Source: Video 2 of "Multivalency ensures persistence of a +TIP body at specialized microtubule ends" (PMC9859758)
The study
The authors examine how three budding yeast proteins that track microtubule plus-ends, Kar9, Bim1 (related to EB1) and Bik1 (related to CLIP-170), interact with one another, using purified proteins and living yeast.

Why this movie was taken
It belongs to a set of test-tube films in which the three proteins are mixed in different combinations to compare their behaviour. This one has wild-type Kar9 and Bim1 without Bik1. There are no cells and no microtubules: the proteins were made in bacteria, mixed at high salt, then diluted to 10 µM each in about 220 mM NaCl, pH 7.5, without a crowding agent. It is a single panel of phase contrast (transmitted light) in one plane close to the coverglass; grey levels are optical contrast, not a fluorescent marker. The printed clock runs from 0 to 333 s, about 3 s per frame over 112 frames. How long after dilution 0 s falls is not stated. No scale bar is visible in the frames supplied.

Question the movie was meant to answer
What does the Kar9 and Bim1 mixture look like at reduced salt, and how, if at all, does it change over minutes?

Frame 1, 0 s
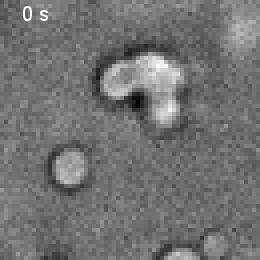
Kar9 and Bim1 have already separated from the diluted solution into dense bodies, so assembly began before the clock starts. In yeast, Bim1, a dimeric EB1 relative, tracks growing microtubule plus-ends and recruits Kar9, which links them to the myosin Myo2 so that actin-based transport can orient the spindle. Kar9 also self-associates and contacts Bim1 through several sites, and such multivalent binding can build a network. High salt probably kept these contacts weak; dilution to about 220 mM NaCl strengthens them, and the film tests whether the resulting material flows, fuses, hardens or stays put, without Bik1 or microtubules.

Some bodies are round and smooth-edged, as expected if surface tension shapes a liquid. The largest is a bent body of at least three joined lobes with a deep notch, so it has not relaxed to a sphere. It could be droplets caught during coalescence, or a gel-like cluster whose parts stuck without merging; one frame cannot decide. Rounding over the coming seconds to minutes would favour liquid, a persistent notch a stiffer or surface-pinned material. Phase contrast shows that the bodies differ optically from the surrounding solution, but not how much Kar9 or Bim1 each contains.

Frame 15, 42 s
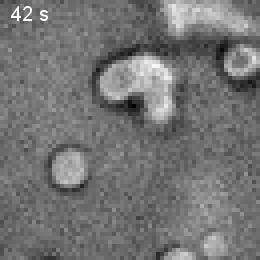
The Kar9-Bim1 body is slowly relaxing, which favours a viscous liquid over a rigid gel. Over 42 s its lobes blend into one smooth bent body: the waist above the lower lobe fills in, the outer shoulder draws back and the lower arm shortens slightly, while the notch narrows little. Surface tension probably drives this, with Kar9 and Bim1 contacts breaking and re-forming so that material can flow from the tightly curved parts into the necks. The slowness suggests high viscosity or drag from adhesion to the glass, though part of the change could be the lower lobe settling into focus.

Other bodies are arriving from the solution above. A blurred spot beside the lobed body sharpens into a round droplet by 36 s, and a larger irregular mass appears above, so dense material is probably sinking and collecting on the coverglass. The isolated round droplet keeps its size and place, showing no measurable growth or dissolution.

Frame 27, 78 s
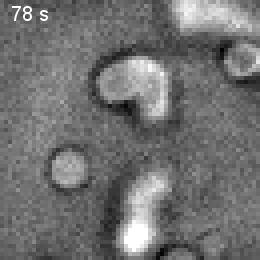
Kar9-Bim1 material is still reaching the coverglass, now as a large elongated body. It begins as a faint, drifting blur that is already present at 42-48 s, takes on a long shape by 51-54 s, gains contrast by 60-66 s, and then swings and drifts back and forth through 78 s, so it is probably sinking and not yet anchored. Its thick end and thinner bent arm suggest that droplets collided in suspension and joined faster than they could round up. Its high brightness probably reflects its height above focus, not extra protein.

The settled bent body continues its slow relaxation: its long axis shortens by about 7% over this interval, the lower arm thickens, and about a third of the notch fills in. This again fits viscous flow driven by surface tension, with Kar9-Bim1 contacts rearranging, although adhesion to the glass may slow it. The irregular mass beside the field edge has also begun to draw in its free end, which could be the same relaxation or a change of tilt. The isolated droplet remains round and unchanged in size, so ripening by exchange through the solution is not measurable here. A small droplet near the new arrival fades, but a focus change could explain that as well as dissolution.

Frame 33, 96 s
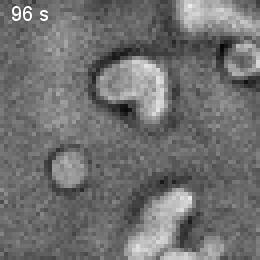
The newly arrived Kar9-Bim1 body is approaching the focal plane near the coverglass. It keeps shifting and tilting through 93 s, so it is still mobile. Meanwhile the glare of its thick end subsides, and by 96 s it is a fairly evenly grey rod with a dark rim along its upper part. That supports height, not extra protein, as the cause of its earlier brightness. It also looks straighter and more uniform in width, which could be flow driven by surface tension, but a tilted body lying flatter would look similar.

The lower end of the rod now overlaps a droplet at the field edge. Overlap at different heights would look the same as contact, so neither touching nor fusion is shown.

The older bent body barely changes and its notch persists, so relaxation is slow, consistent with high viscosity or pinning to the glass. The isolated droplet keeps its size. A faint small droplet near the rod comes and goes, which fits focus or drift better than dissolution.

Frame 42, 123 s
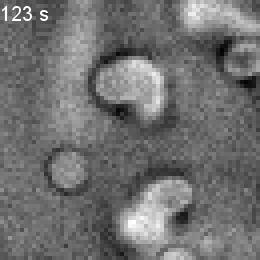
The newest Kar9-Bim1 body now seems to be anchoring to the coverglass by one end. By 99-102 s its upper end is a rounded, evenly grey lobe with a dark rim, and this lobe then holds its place while the lower part swings until about 114 s. That lower part stays bright and soft-edged, so it is probably still above focus. The body looks shorter and thicker, but tilt could mimic flow driven by surface tension. Its lower part swings away from the droplet at the field edge at 99-111 s and only later comes back alongside it, so the two had not joined.

The older bent body keeps relaxing slowly: its long axis shortens by about 5% and its notch becomes shallower, again favouring a viscous liquid. The isolated droplet keeps its outline, but its interior loses about a third of its contrast against the solution, mostly between 84 and 108 s, from sinking closer to focus or from becoming thinner; this does not show dissolution. A long blur strengthening beside the bent body is probably another large assembly lying above the focal plane.

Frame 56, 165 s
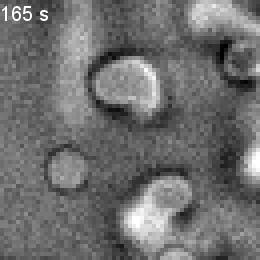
The Kar9-Bim1 mixture continues to behave like a slow, viscous liquid. The older bent body has steadily drawn in its lower arm and nearly filled its notch, leaving a compact bean with only a shallow dent. Because this smoothing has gone on for more than two minutes in a body already in focus, settling alone is an unlikely explanation; surface tension is probably pulling material into the concave side as Kar9-Bim1 contacts rearrange. A permanently crosslinked gel would be expected to keep its notch; in the companion film of Kar9 alone, the clusters do stay jagged and branched for ten minutes. Drag from the glass may still slow the flow.

The irregular mass beside the field edge is still drawing in its free end, so a second assembly may be relaxing, although it is out of focus and cut off by the edge. The anchored body has stopped swinging. Its upper lobe is now rounder and sharper-edged, while the lower part stays bright and probably above focus, so the two have not visibly merged into one rounded shape. The isolated droplet keeps its size.

Another mass enters at the field edge by 147-150 s, is gone at 159 s and returns brighter at 165 s, so it is still drifting unattached. The long blur narrows but remains out of focus.

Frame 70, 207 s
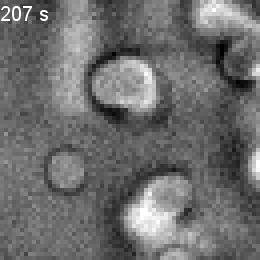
The older Kar9-Bim1 body has now almost lost its bend, the strongest sign so far that this material flows. Its lower arm has drawn in further and the remaining dent is nearly gone, leaving a compact oval about 1.3 times as long as wide. The change is gradual, as expected if surface tension weakens as a driving force once the sharp curves are gone. Kar9-Bim1 contacts therefore probably still rearrange after more than three minutes, although this cannot separate high internal viscosity from drag on the glass.

The irregular mass at the upper field edge keeps drawing in its free end, but more slowly than in the first two minutes. The anchored body may be starting the same process: its upper lobe stays put, while the lower part shifts slightly inward and the dark cleft between them shrinks. The lower part is probably still above focus, so a small tilt could look the same.

The isolated droplet keeps its size. The mass that returned at the side edge stays near one place with only small shifts, so it may be loosely held. The long blur has not come into focus, so it is not measurably sinking.

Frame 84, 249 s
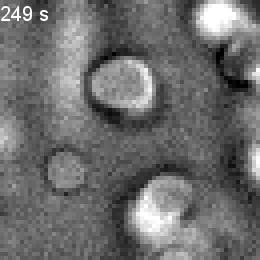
The Kar9-Bim1 mixture is still relaxing as its oldest settled body nears a rounded shape. That body's former arm draws in slightly further and its underside becomes more evenly curved, leaving a blunt oval with almost no dent. Filling of the dent has slowed because little dent is left, but the oval goes on shortening, from about 1.30 to 1.26 times as long as wide. Nothing here suggests that the Kar9-Bim1 contacts are hardening.

The anchored body continues the inward shift of its lower part toward the fixed upper lobe, and their cleft looks a little shallower. This fits slow merging, but the lower part remains bright and out of focus, so tilt is not excluded.

Assemblies are still suspended after four minutes: a blurred one passes near the isolated droplet at 243 s and has moved to the field edge by 249 s, without visibly disturbing it. The mass at the upper edge, which had been slowly drawing in, turns much brighter and more compact between 237 and 246 s. So sudden a change is more likely a tilt, or another body arriving over it, than slow flow. The isolated droplet keeps nearly the same size, with no clear exchange-driven growth or dissolution.

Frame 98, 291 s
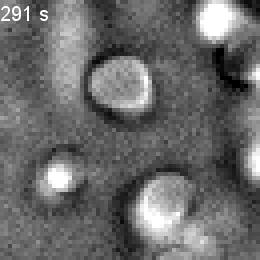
A suspended Kar9-Bim1 droplet now appears to be captured by the isolated one, showing how these bodies probably grow: by collision and sticking. A blurred droplet, possibly the one that passed earlier, wanders around the settled droplet until 264 s, overlaps its side by 267 s and straddles its edge from 273 s. Before that it jumped by up to one or two droplet diameters between frames; from 273 to 291 s it only creeps a little further onto the droplet. This abrupt loss of mobility suggests that surface-exposed Kar9 and Bim1 sites bind across the contact, although it could instead have stuck to the glass beside the droplet. Fusion is not shown: the newcomer stays bright, probably because it sits above focus, and part of the settled droplet's rim remains visible. If they are in contact, merging takes longer than about 15 s, as the slow rounding of the larger bodies would predict.

The oldest body shortens further, to about 1.2 times as long as wide, and its underside rounds. The anchored body's lower part also draws inward, making it more compact, which strengthens the case for slow merging, although tilt remains possible. Beside its lower end a blurred assembly gains contrast from about 267 s, another body gathering at the same place.

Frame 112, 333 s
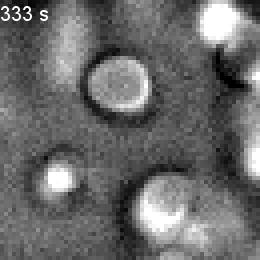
The Kar9-Bim1 mixture ends the film as a slow, viscous liquid whose captured bodies stay together but take minutes to merge. The oldest body, once lobed and notched, is now a nearly round droplet, and it is still rounding: over these 42 s its length falls from about 1.20 to 1.14 times its width, at least as fast a change as in the preceding intervals. Flow has therefore neither finished nor visibly stiffened after five and a half minutes.

The newcomer stays on the edge of the isolated droplet with almost no movement, about a minute after it stopped wandering. That supports lasting adhesion, probably through Kar9-Bim1 contacts across the interface or by sticking to the glass beside it, but it remains bright and distinct, so fusion is still unproven. The anchored body keeps its grey upper lobe and bright lower part, which moves inward only slightly further. The cleft between them fades, but the blurred material beside it spreads and brightens by about 315 s and may simply mask it.

Over 333 s, Kar9 and Bim1 without Bik1 thus form bodies that collect, stick and slowly round up. Shape alone cannot separate internal viscosity from drag on the glass, or show how fast the proteins exchange.

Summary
Kar9 and Bim1, with neither Bik1 nor microtubules, had already condensed into dense bodies by 0 s. Kar9 self-association and several Kar9-Bim1 contacts can build such a network, and lower salt probably strengthens them. A lobed, deeply notched body on the glass smoothed into a bent shape by 42-78 s, a bean by 165 s, a blunt oval by 249 s and a nearly round droplet by 333 s. Its long axis shrank by about 30% and its length-to-width ratio fell from about 1.4 to 1.14, still falling at the end. Surface tension probably drove this flow while contacts broke and re-formed. Other assemblies kept arriving: an elongated one, a faint blur at 42-54 s, swung until about 114 s, anchored by one end and then became more compact. An out-of-focus mass at the field edge also drew in its free end until about 210 s. A wandering droplet stopped on the edge of the isolated droplet by about 273-276 s and stayed there, still distinct, to the end. These bodies therefore appear to stick quickly and round up over minutes. Drag from the glass and focus changes limit any estimate of viscosity.

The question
At reduced salt, the mixture forms dense, smooth-edged droplets and irregular joined clusters that collect near the coverglass. Over minutes it changes as a slow, viscous liquid would: the frames at 0, 78, 165, 249 and 333 s show the same settled body rounding up. The companion films put this between extremes. Kar9 alone stays in jagged clusters for 630 s, and other work reports that Kar9 alone aggregates and Bim1 alone does not phase separate, whereas Bik1 forms liquid droplets alone [PMC11782662]; Bim1 therefore seems to make Kar9 fluid. With all three proteins, a fused pair went from a ratio of about 1.4 to 1.1 in about one minute, compared with about four minutes here, so Bik1 may make the material flow faster. That comparison rests on one body per film, with different shapes and possibly different drag. No complete fusion of two separately followed droplets is seen here, the onset of condensation is missed, and neither protein exchange nor salt dependence is measured.

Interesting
First, sticking seems much faster than merging: the captured droplet stops by about 273-276 s yet remains distinct at 333 s. Surface-exposed binding sites may hold droplets before their interiors mix. Confidence is low to moderate, because overlap at different heights or sticking to the glass could look the same. Two-colour droplets imaged in z-stacks would test it.

Second, the isolated droplet keeps nearly constant size until the newcomer covers it, beside a much larger body. Ripening may be slow because little protein stays dissolved or exchange is slow. The absence of shrinkage is fairly secure, the cause uncertain. Longer films, photobleaching recovery and dilute-phase measurements would help.

Third, the same droplet loses about 40% of its contrast against the solution, mostly between 84 and 108 s, and its radius seems to grow by about 5% between 0 and 249 s. It could be wetting the glass and flattening. However, the large body's outline shrank in area by about a fifth as it rounded, the opposite of spreading, and in the three-protein film droplets change from light to dark as they come into focus. Confidence is low, since settling or focus drift could explain it. Side views and comparison of passivated with bare glass would test it.

